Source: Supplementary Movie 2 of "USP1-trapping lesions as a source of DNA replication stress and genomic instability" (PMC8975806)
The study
The authors ask what self-cleavage of the deubiquitinase USP1 does during DNA replication in human cells, comparing wild-type USP1 with mutants, using DNA fibres, sequencing and single-molecule imaging.

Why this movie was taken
It is an example of the raw data behind super-resolution (single-molecule localization) images. HCT116 cells (human colon cancer line) lacking their own USP1 were transfected with HaloTag-USP1; which version (wild-type or mutant) this cell carries is not stated. USP1 was labelled with the dye JF549 and new DNA with EdU. Soluble proteins were washed out and the cells fixed, so nothing is alive. Single grey panel: JF549 channel only, bright spots report HaloTag-USP1 fluorescence; the EdU channel of the same cell is in another movie. Laser illumination makes dye molecules blink. Recorded at 30 ms per frame; 500 of the frames are shown, which ones is not stated. Scale bar 2000 nm.

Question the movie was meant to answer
Where in the field do single USP1 signals appear, and how do they change from frame to frame?

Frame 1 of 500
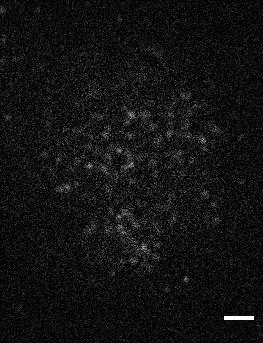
The HaloTag-USP1 left in this fixed HCT116 cell is the fraction that resisted washing, so it was probably bound to chromatin or other insoluble structures when the cell was fixed. From other work, USP1 pairs with UAF1 and removes ubiquitin from two proteins: PCNA, the clamp that holds polymerases on DNA and recruits translesion polymerases when ubiquitinated, and FANCD2, whose deubiquitination is needed for DNA crosslink repair [PMC2148256]. USP1 can also cut itself just after the Gly670-Gly671 motif [PMC4326527], and the study asks what that cleavage does during replication. Whether this cell's USP1 can cleave itself is not stated.

The JF549 signal comes from roughly 90 clear spots, many faint and partly overlapping, spread over about 12 µm, a plausible size for an HCT116 nucleus, though nothing in this channel marks the nuclear boundary. USP1 is unevenly distributed: some spots stand alone, while others form small groups and a short curved chain in the lower part of the field. A few spots lie well outside, perhaps residual protein, stray dye or, near the field's edge, a neighbouring nucleus. Each spot is blurred by diffraction, so it could hold one emitter or several, and clustering cannot yet be judged. Without the EdU channel, no spot can be assigned to a fork. With the protein fixed, changes over the coming frames should mainly report dye blinking and bleaching, not USP1 binding or leaving.

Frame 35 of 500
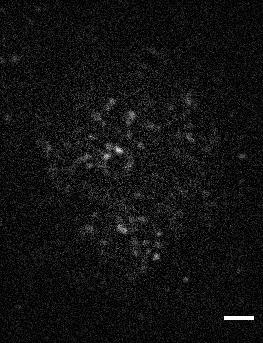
The USP1 molecules stay where fixation locked them, while the JF549 dyes they carry switch between bright and dark states, so each frame samples a partly different subset of the same bound protein. A site near the centre is visible in frame 1, reappears at the same place several times and is now the brightest, with a neighbour newly lit beside it. The lower site at the curved chain also recurs, but most of the chain has gone dark, so its shape partly reflected which dyes were on. The pair at the left and a bright spot at the right have faded, through a dark state or bleaching.

The signals still fill the same region, without drifting, which supports immobile protein. A recurring site could be one dye blinking repeatedly or several USP1 molecules closer together than the diffraction limit, so counting flashes would overestimate molecules. An isolated spot beyond the lower cluster also goes fully dark and returns in place several times, as a single dye would. That behaviour cannot tell stray dye from dye on USP1.

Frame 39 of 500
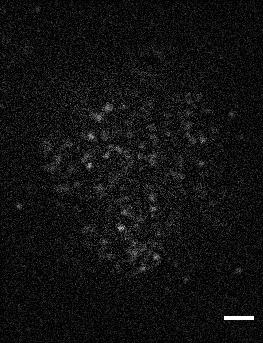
The bound USP1 shows no detectable movement over these few frames; what changes is how strongly each JF549-labelled site emits. The central site that dominated the previous frame loses about a third of its signal at once and is down to about half two frames later, but it never goes dark, while the spot above it is nearly halved in a single frame. Meanwhile, several sites on the upper left brighten, some where weak signal was already present. One spot toward the right lights for two frames, then fades sharply. Such abrupt, in-place switching is what blinking dyes would give, and fixation makes USP1 exchange an unlikely cause.

The bright lower site stays lit throughout. Its shape changes from elongated to more compact, hinting at two or more emitters closer than the blur can separate, although noise could contribute. A single dye with a long bright period would also persist.

Isolated spots outside the main region blink too, some going fully dark between flashes. The central site's incomplete fade is easier to explain if it holds several dyes, though one dye switching partway through exposures could also give intermediate brightness.

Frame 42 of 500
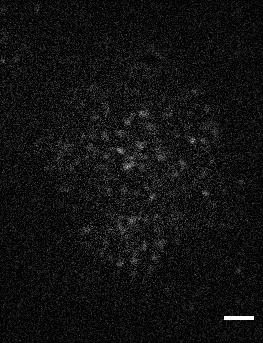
The fixed USP1 still shows no movement. Over these three steps, the JF549 dyes emitting in the upper left have largely given way to others nearer the centre. The upper-left sites go out one by one: the lowest is lost by the next frame, while others linger for a frame or two. Three central sites then stand out, at least two of them already weakly lit one frame earlier. This staggered, in-place switching fits dyes blinking independently, so the apparent shift toward the centre is not USP1 relocating.

Bright periods differ between sites. One below the centre stays lit in every frame and one at the right for three frames, while the bright lower site brightens for one frame and then dims in two steps to about two thirds of that peak, still well above background. A partial, stepwise dimming could mean several dyes switching off in turn, or one dye going dark partway through an exposure. The lower cluster also flares and dims, so an accumulated map, not any single frame, is needed to judge USP1's distribution.

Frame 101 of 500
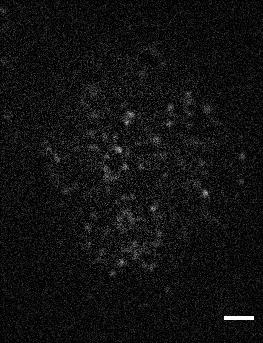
The fixed USP1 still occupies the same region, and repeated signals at fixed positions show how stable the sample is. A site at the right edge of the central region is lit, dark, lit, dark and lit again, always in the same place, arguing against both drift and protein exchange. A single JF549 dye or several unresolved ones could give this pattern.

A site left of centre emits at varying strength throughout. Its signal stretches to one side shortly before the current frame, then becomes compact again. This suggests that a second dye a few hundred nanometres away lit briefly, so at least two USP1 molecules may lie there. A site in the lower cluster similarly brightens, elongates and then nearly disappears.

The faint ring of signals now just below the site left of centre is more than a chance set of lit dyes. Added up over the frames since the previous note, sites at the same positions outline an incomplete rim about 1.8 µm across, nearly twice as bright as the centre it surrounds. Retained USP1 is therefore sparse inside and denser along the rim. The rim is uneven, and whether it follows a real nuclear structure, such as a small nucleolus, is a guess. Active sites remain numerous, so bleaching has not visibly exhausted the labelled pool.

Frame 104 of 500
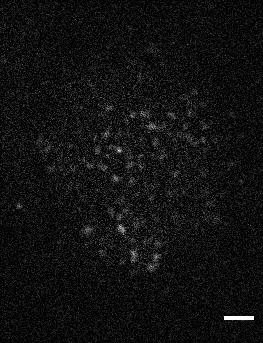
The USP1 is still locked in place, and a possible false trace of movement here is better explained by two neighbouring sites taking turns. In the lower half, one site flares a frame after the previous one and dims at the next, while another roughly 0.8 µm away appears weakly and then brightens. Faint signal remains at the first position as the second brightens, so these are probably separate JF549 dyes on separate USP1 molecules, not one protein moving.

The ring left of centre is hard to see in any one of these frames because only some of its sites emit strongly at once. Summed over the three frames, the rim is still about twice as bright as its centre, so the arrangement of USP1 persists while its visible outline flickers. One site at its lower edge recurs in three successive frames, while the site above it emits throughout, strongest in the second frame. Other sites last one or two frames: the bright right-edge site loses more than half its signal in one frame and is dark by the next, while several upper sites light up. Lifetimes this varied mean that brightness or persistence in a few frames cannot measure how much USP1 is bound.

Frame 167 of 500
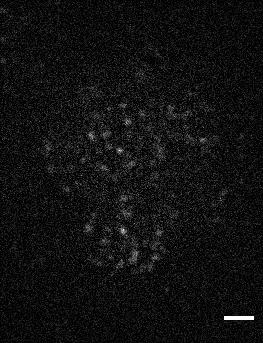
The fixed USP1 is still being resampled in place, and one apparent step probably reveals two emitters. The bright site below centre is elongated in the previous frame, fades, flares again in the same elongated form, and now returns compact, about 0.2 µm toward its lower end. The site left of centre and sites in the lower cluster hold their positions, so drift is unlikely. More likely, neighbouring JF549 dyes are contributing in different proportions, perhaps on separate USP1 molecules, although noise also shifts a spot's apparent centre.

The site left of centre alternates between bright and barely detectable, so fading does not mean permanent bleaching. A right-edge site also returns after dimming.

Along the lower cluster, different sites light at different moments yet repeatedly outline a curved border. This suggests that the lower chain seen at the start was partly a real arrangement of bound USP1, perhaps following a nuclear or nucleolar edge, which this channel cannot identify. Signals remain numerous, with no clear depletion.

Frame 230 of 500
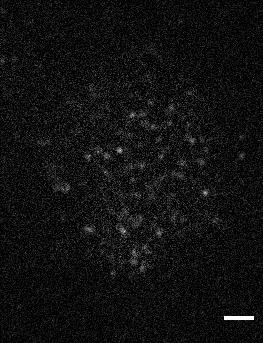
The USP1 remains fixed in place, while JF549 dyes keep returning from dark states. The site left of centre is bright early, barely detectable midway, then lit again at the same position. The right-edge site also fades and recovers, so neither loss was permanent bleaching. The site below centre goes from compact to elongated again, strengthening the case for at least two emitters there, probably on separate USP1 molecules.

The partial ring just below the site left of centre stands out briefly and fades again in single frames, but the sites along it keep being resampled. Over this interval, its rim emits about twice as much as its centre, as before. USP1 may therefore surround a small excluded region such as a nucleolus, though this channel cannot identify it. In the lower cluster, signals at one point fill the interior, yet the accumulated signal still leaves a weaker centre.

The isolated spot beyond the lower cluster, which blinked often early in the movie, stays dark throughout this interval, and another outlying spot becomes rare. Bleaching probably explains at least some of this, although a long dark state is possible. Inside the nucleus, active sites remain numerous, with only a slight fall in signal.

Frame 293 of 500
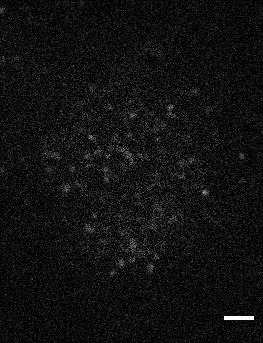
Bound USP1 stays in place, and the sites where JF549 keeps returning begin to show where it is dense. Just left of centre, several USP1 molecules probably lie close together: a curved streak over 1 µm long lights briefly, then separate spots recur along the same path, including two in the current frame. This path forms one side of the partial ring, whose centre stays dark when the interval is added up. Whether these molecules share a chromatin fibre or replication domain cannot be told without EdU. The lower cluster also flares repeatedly around one position.

Between these upper and lower groups, a band looks weak in most of the frames. Averaged over many frames it is about a third dimmer than the groups, but it holds a similar density of sites, so USP1 is probably fainter or more out of focus there, not excluded.

The right-edge site is lit, undetectable for a stretch, then bright again in place. The elongated site below centre fades to near background, through dark states or bleaching. In the current frame the usual brightest sites happen to be dim together, but the number of lit spots is typical of the interval. Since the start, emission from the nuclear sites has slipped by roughly a tenth, while the right-edge site still reaches its early brightness when lit. That points to slow bleaching, not weaker illumination.

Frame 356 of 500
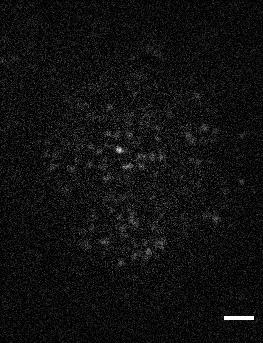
The bound USP1 still shows no movement, and just left of centre the same few sites keep being resampled. One site lies on the earlier curved path: it begins as part of a short streak, flares with a tail to one side, fades almost to background, then returns as the brightest signal in the current frame. About 1.2 µm below it, a second site recurs in several frames, goes dark, and is lit again now. This supports a local concentration of USP1, although a few repeatedly blinking JF549 dyes could look the same.

In the lower cluster, sites repeatedly light around a weaker interior, and the accumulated rim is about 2.1 µm across. That supports the curved-border reading; USP1 may line an excluded region such as a nucleolus, though interior flashes argue against a clean ring.

The sparse band between the groups is not a clean gap: a site near its lower edge lights in several frames. Slow loss continues, with emission from the nuclear sites now some 10-15% below its starting level and fewer spots lit per frame. Many sites still return, so most of the label is not exhausted.

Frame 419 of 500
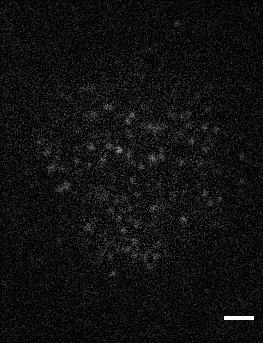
The USP1 still shows no movement, and the curved path just left of centre again proves to be several emitters. Its upper site stays bright, then weakens as a hooked streak briefly reaches the second site just over 1 µm below. The lower end then shines while the upper is faint, and the upper recovers as the lower goes dark. The streak spans several diffraction blurs, so one fixed JF549 dye cannot explain it; several USP1 molecules probably lie along this path, perhaps on shared chromatin.

Bound USP1 is also repeatedly reported at the left edge, where an elongated site persists after starting weakly, and at the lowest tip of the lower cluster, which recurs after being unlit at the start. A short arm leading up from that tip lights more than once, modestly supporting the curved border.

The band between the groups holds several weak sites, so it looks dimmer rather than excluded. Many sites remain active, but emission from the nuclear sites is now about a sixth below its starting level, a gradual loss best explained by bleaching. A spot far outside the nucleus begins flashing near the end of the interval, either a dye leaving a very long dark state or newly arrived stray dye.

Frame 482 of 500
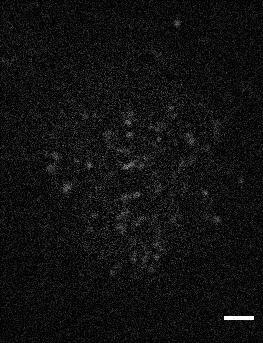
The USP1 stays fixed, and its JF549 dyes are still cycling late in the recording. On the curved path just left of centre, the upper site nearly vanishes early, then returns and stays the most reliable emitter until it falls to a faint remnant in the current frame. The lower site, about 1.2 µm away, appears while the upper one is still bright, then lights as an elongated streak. That overlap again shows separate emitters rather than one USP1 moving along the path.

At the left edge, signal goes from an elongated pair to a more compact spot at one end, so at least two dyes probably lie there. The right-edge site flares, goes dark and flares again in place. One lower-cluster site recurs strongly before fading, showing how a few persistent dyes can dominate its apparent shape.

The spot far outside, which started flashing only shortly before this interval, blinks and returns in place, so accumulation would also reinforce such background. About a quarter fewer spots are lit per frame than at the start, although the right-edge site is as bright as ever when on. Bleaching has therefore removed part of the label, but many sites remain active.

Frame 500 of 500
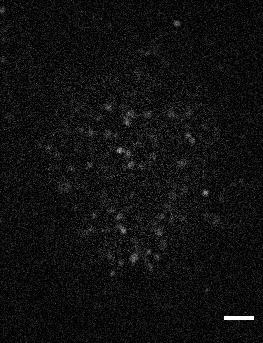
The fixed USP1 ends the recording where it began, and the curved path just left of centre gives its clearest evidence yet of separate emitters. The lower site is bright first while the upper is weak; the upper then flares as the lower goes dark, both fade, and a faint trail appears between them. In the current frame the trail resolves into a bright upper spot, a weaker one beside it and the lower site about 1.2 µm away, so several USP1 molecules probably lie there. Over the whole movie the two sites brighten and dim independently of each other.

The right-edge site goes undetectable, then returns bright in place, another reversible dark state. One site in the upper part of the lower cluster recurs in most frames, as does the cluster's lowest tip. The band between groups stays dim, though one site within it lights twice.

Active JF549 remains to the end, but emission from the nuclear sites has fallen by about a fifth since the start, so slow bleaching accompanies the blinking. The movie thus maps retained USP1 rather than its dynamics; neither molecule numbers nor association with replication forks can be read from this channel alone.

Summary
USP1, partnered with UAF1, is known from other work to deubiquitinate PCNA and FANCD2 [PMC2148256]. This movie shows no such activity: the HCT116 cell is fixed, and only wash-resistant, probably chromatin-bound HaloTag-USP1 remains. Blinking JF549 dyes resample the same bound protein frame after frame.

Signals fill a lobed region about 12 µm across from frame 1 to frame 500 without measurable drift. The companion EdU movie of this cell has the same outline, so this is very probably a nucleus that was replicating DNA. Neighbouring frames share flashes, most of which last one to three frames; if the frames are consecutive, that is about 30-90 ms and the movie spans 15 s. The upper site just left of centre is lit in frames 1, 42, 167, 356 and 500, though it dimmed repeatedly between. The right-edge site is lit in frames 1 and 42, undetectable in 167 and 356, and bright again in 500, a reversible dark state. Slow loss is superimposed: emission from nuclear sites falls by about a fifth and lit spots per frame by about a quarter, while the right-edge site keeps its peak brightness. That indicates bleaching, not dimmer illumination.

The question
The movie answers this partly. About 80 USP1 signals are clear in an early frame and about 60 in a late one, and accumulation shows some 170 fixed sites. They form an upper group and a smaller lower cluster, joined by a dimmer band (frames 167, 356 and 500), with occasional spots well outside (frames 1 and 500). They change by lighting, dimming and returning at fixed positions, not by moving: compare the site left of centre in all five frames, and the right-edge site in frames 42, 167 and 500. Blinking explains this better than USP1 exchange, which fixation makes unlikely. Isolated outside spots go fully dark between flashes, and two stop for good by about frame 216, probably bleached; a third starts only near frame 400. Whether each nuclear signal is a single molecule remains unclear, because many overlap. Counts, cleavage effects and fork association cannot be read here.

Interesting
First, USP1 may be locally concentrated on a curved path just left of centre, where two sites about 1.2 µm apart recur, fluctuate independently and are sometimes lit together (frames 42 and 500). The path is one side of a fixed, incomplete ring about 1.8 µm across, whose rim stays about twice as bright as its centre in every part of the movie. EdU is also low at its centre, so a small nucleolus is a reasonable guess, but alignment between the two movies is unverified and confidence is low. A nucleolar marker, with blink-corrected clustering against randomized positions, would test it.

Second, USP1 is about a third dimmer in the band between the groups, and there is a weaker interior inside the lower cluster, with a rim about 2.1 µm across. EdU is not depleted in either place, so nucleolar exclusion is less likely there than at the upper ring. Fewer USP1 molecules per site or limited focal depth could explain the band; three-dimensional localization and a DNA stain would help.

Third, some sites emit far more than others, such as the upper site left of centre and the elongated site below centre. Averaged over the movie, the former gives about twice the signal of the right-edge blinker and rarely goes dark, and the two ends of the latter fluctuate largely separately. Several emitters are therefore likely at both, with moderate confidence, though brightness may vary with focus. Calibrating blinking on sparse HaloTag-JF549 and counting bleaching steps would give numbers, with dye-only cells measuring background.

